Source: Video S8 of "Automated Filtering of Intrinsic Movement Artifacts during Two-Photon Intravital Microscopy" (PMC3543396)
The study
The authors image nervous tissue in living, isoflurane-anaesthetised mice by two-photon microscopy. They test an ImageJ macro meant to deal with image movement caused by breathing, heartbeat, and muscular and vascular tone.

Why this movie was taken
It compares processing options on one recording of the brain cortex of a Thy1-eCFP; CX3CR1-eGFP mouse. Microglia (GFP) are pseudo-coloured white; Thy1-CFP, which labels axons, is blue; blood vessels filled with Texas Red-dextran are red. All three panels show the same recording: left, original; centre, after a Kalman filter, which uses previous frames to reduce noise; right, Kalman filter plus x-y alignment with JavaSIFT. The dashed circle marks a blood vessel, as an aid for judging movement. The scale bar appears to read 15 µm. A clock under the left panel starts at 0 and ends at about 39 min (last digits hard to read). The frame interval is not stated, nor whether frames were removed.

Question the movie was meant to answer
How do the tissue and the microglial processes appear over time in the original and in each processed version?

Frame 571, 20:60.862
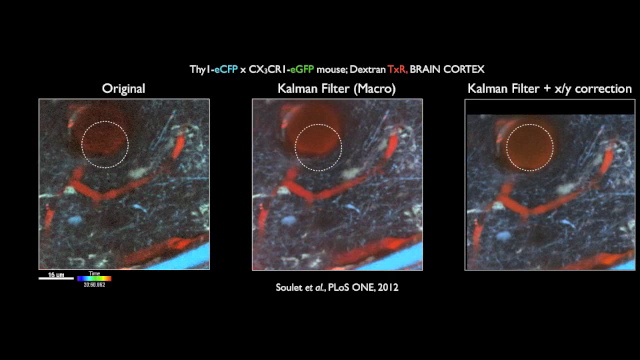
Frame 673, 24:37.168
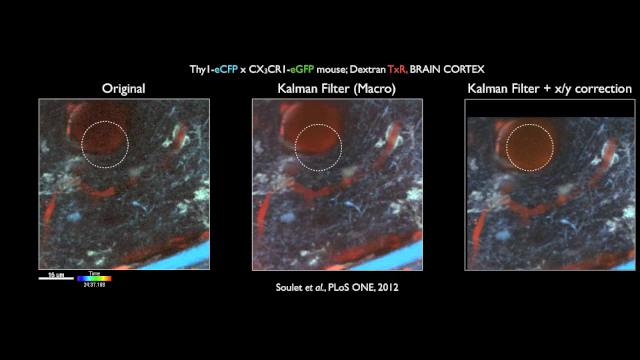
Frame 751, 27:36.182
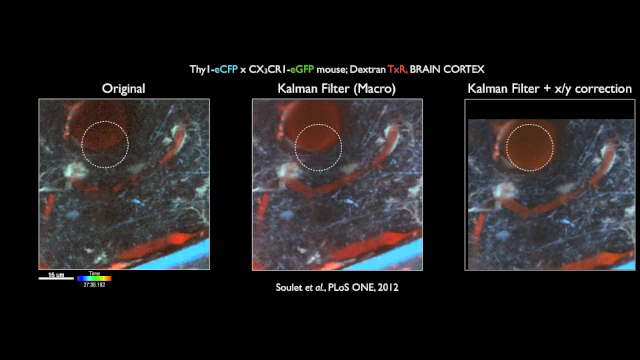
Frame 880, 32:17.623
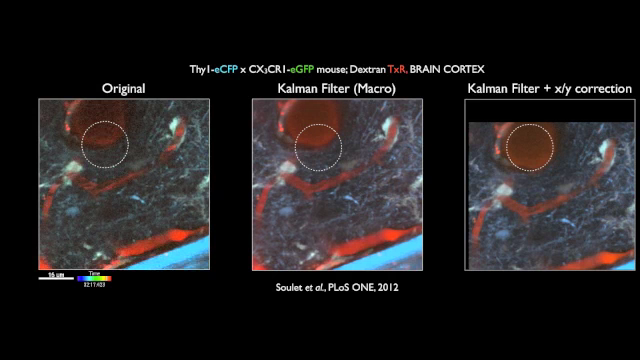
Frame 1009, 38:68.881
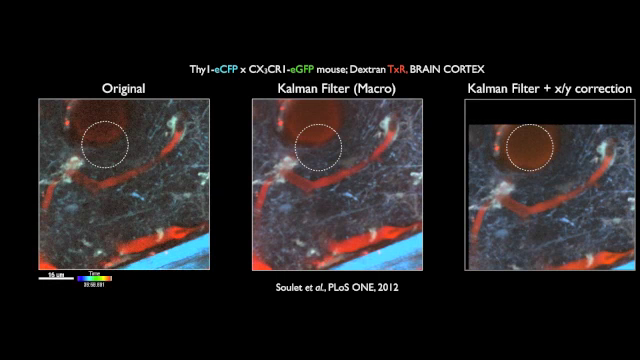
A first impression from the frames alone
Microglial body or processes probably wrapped round a capillary side branch, with a lumen that opens and closes in the optical section. Seen: near frame 551 a small GFP profile lies by a dextran-filled side branch. By frames 751-754 it is a rosette with faint dextran at its centre, at 783 a compact GFP-bright body, at 812-841 dimmer with dextran at the centre, and at 870-957 compact again. The dextran centre returns along with long CFP axons, so it follows depth. Known: juxtavascular microglia in mouse cortex can wrap capillaries and sit at forks. Inference: neighbouring slices show GFP covering a lumen and the lumen itself, so this looks like a sleeve or cap on a branch point rather than a passing contact.

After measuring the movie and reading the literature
Microglial processes converge on a capillary branch
In one recording, fine processes of brain immune cells crept inward over about seven minutes onto one short capillary side branch and gathered there as a bright ball; this resembles the known response to vessel injury, but neither injury nor full wrapping was shown.

What cannot be tested comes first: there is no z-stack, cell-type stain, leak assay or record of a lesion, so wrapping in three dimensions, cell identity and cause remain open. The event is 1 fork in 1 recording.

The first reader saw a microglial profile at a capillary fork and inferred a sleeve cut at changing depths. The sequence of images is right. The reading misses that the structure forms during the recording.

Near frame 551 only a small GFP profile lies at the fork. From about 600, beaded processes with bulbous tips enter from the left and above; they surround the red stub by 725, form a rosette by 751 and a ball by 767. The peak of green moves from 16.5 pixels at frame 581 to the centre at 781, about 0.75 um per minute using the scale bar and the clearer clock of Video S2. The unfiltered panel shows the same inward wedge.

Axon texture away from the fork served as a depth marker. Frame 725 matches 621 at 0.95 and 767 matches it at 0.92, while the site brightens from 77 to 131 and 162; a control area dims. The matches are imperfect, and late frames match less well. The dimming at 795-845 does follow depth, and the stub is then visible through the ball. That agrees with a cap or partial sleeve. It does not show a lumen opening or closing, because white-coloured microglia add to the red channel and raw red at the stub rose.

Several results complicate the account. Beads approached the fork earlier, at 407-435, and left. Two other places gained green, but without depth matching. No dextran halo appeared. S11 and S12, seen only as samples, gave no repeat; S2 is this same recording.

Process convergence on a disturbed capillary is the best explanation. Processes closing laser-injured capillaries are established, read here through PMC8421455 and a review because the original was unavailable. The drilled window and laser make damage plausible, not shown.

A short low-flow phase before and during arrival was a lead, but fluctuation later rose in only 3 of 5 segments, clearly in 2, and not in the capped stub.

The source text and figures I opened do not describe the event. It is one well-resolved case of a known kind.

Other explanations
1. A pre-existing junctional microglial body brought into focus by drift. For: steady drift; matches not perfect; 795-845 follows depth. Against: green doubles at matches of 0.91-0.95, with a continuous inward front over about 180 frames. About 12% for the first rise; accepted for the later dimming.
2. A soma moving in along the capillary. For: the final ball is about soma-sized (roughly 20 px, 8 um by eye). Against: it starts as many beads from left and above. About 15%, alone or mixed.
3. Dextran taken up inside the cell. For: red puncta on the large vessel wall resemble loaded perivascular cells. Against: the red centre sits where the stub was before GFP came, and the stub reappears. About 5%.
4. Perivascular macrophage. Beaded parenchymal processes argue against it; the reporter alone cannot exclude it. About 5-10%, overlapping with the others.
5. Kalman or alignment artefact: rejected, since the unfiltered panel shows the front.

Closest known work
Nearest opened: PMC8421455 (passages). Same: microglia at capillary forks and wrapped on capillaries; processes directed to laser injury; cites Lou 2016 for processes that 'plug the leak'. Differs: describes soma position classes and a deliberate laser lesion, not a cap forming on a fork with no reported lesion.
PMC9941648 (review, passages) states that after capillary injury microglia rapidly form dense aggregates of processes and that P2RY12 is needed for closure (Lou 2016). Same: aggregate on a capillary. Differs: injury was made by laser with a leak.
Lou 2016 itself, PMC4743790: tried, not available.
Not opened, search openings only: PMC6513965, photodamage-directed processes under isoflurane in acute windows; PMC10647121, stalled red cells and microglial responses; PMC10952742, pericyte-associated microglia.
Left as new: one time course on a fork without a stated lesion or visible leak.

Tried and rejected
Focus drift as the whole explanation: rejected at matched depth, valid for 795-845. Display gain: control area fell. Kalman lag: same front unfiltered. Dextran leak: none found in one adjacent region; no positive control for a leak exists in this movie, so this is weak. Lumen closure: not testable because white pseudo-colour adds to red. S2 as a replicate: rejected, same field. Flow stall as the cause: segments disagree; arm2 is out of plane at 401-529. First alignment script failed and was rerun; the clock crop of a check missed the clock and S2's was used.

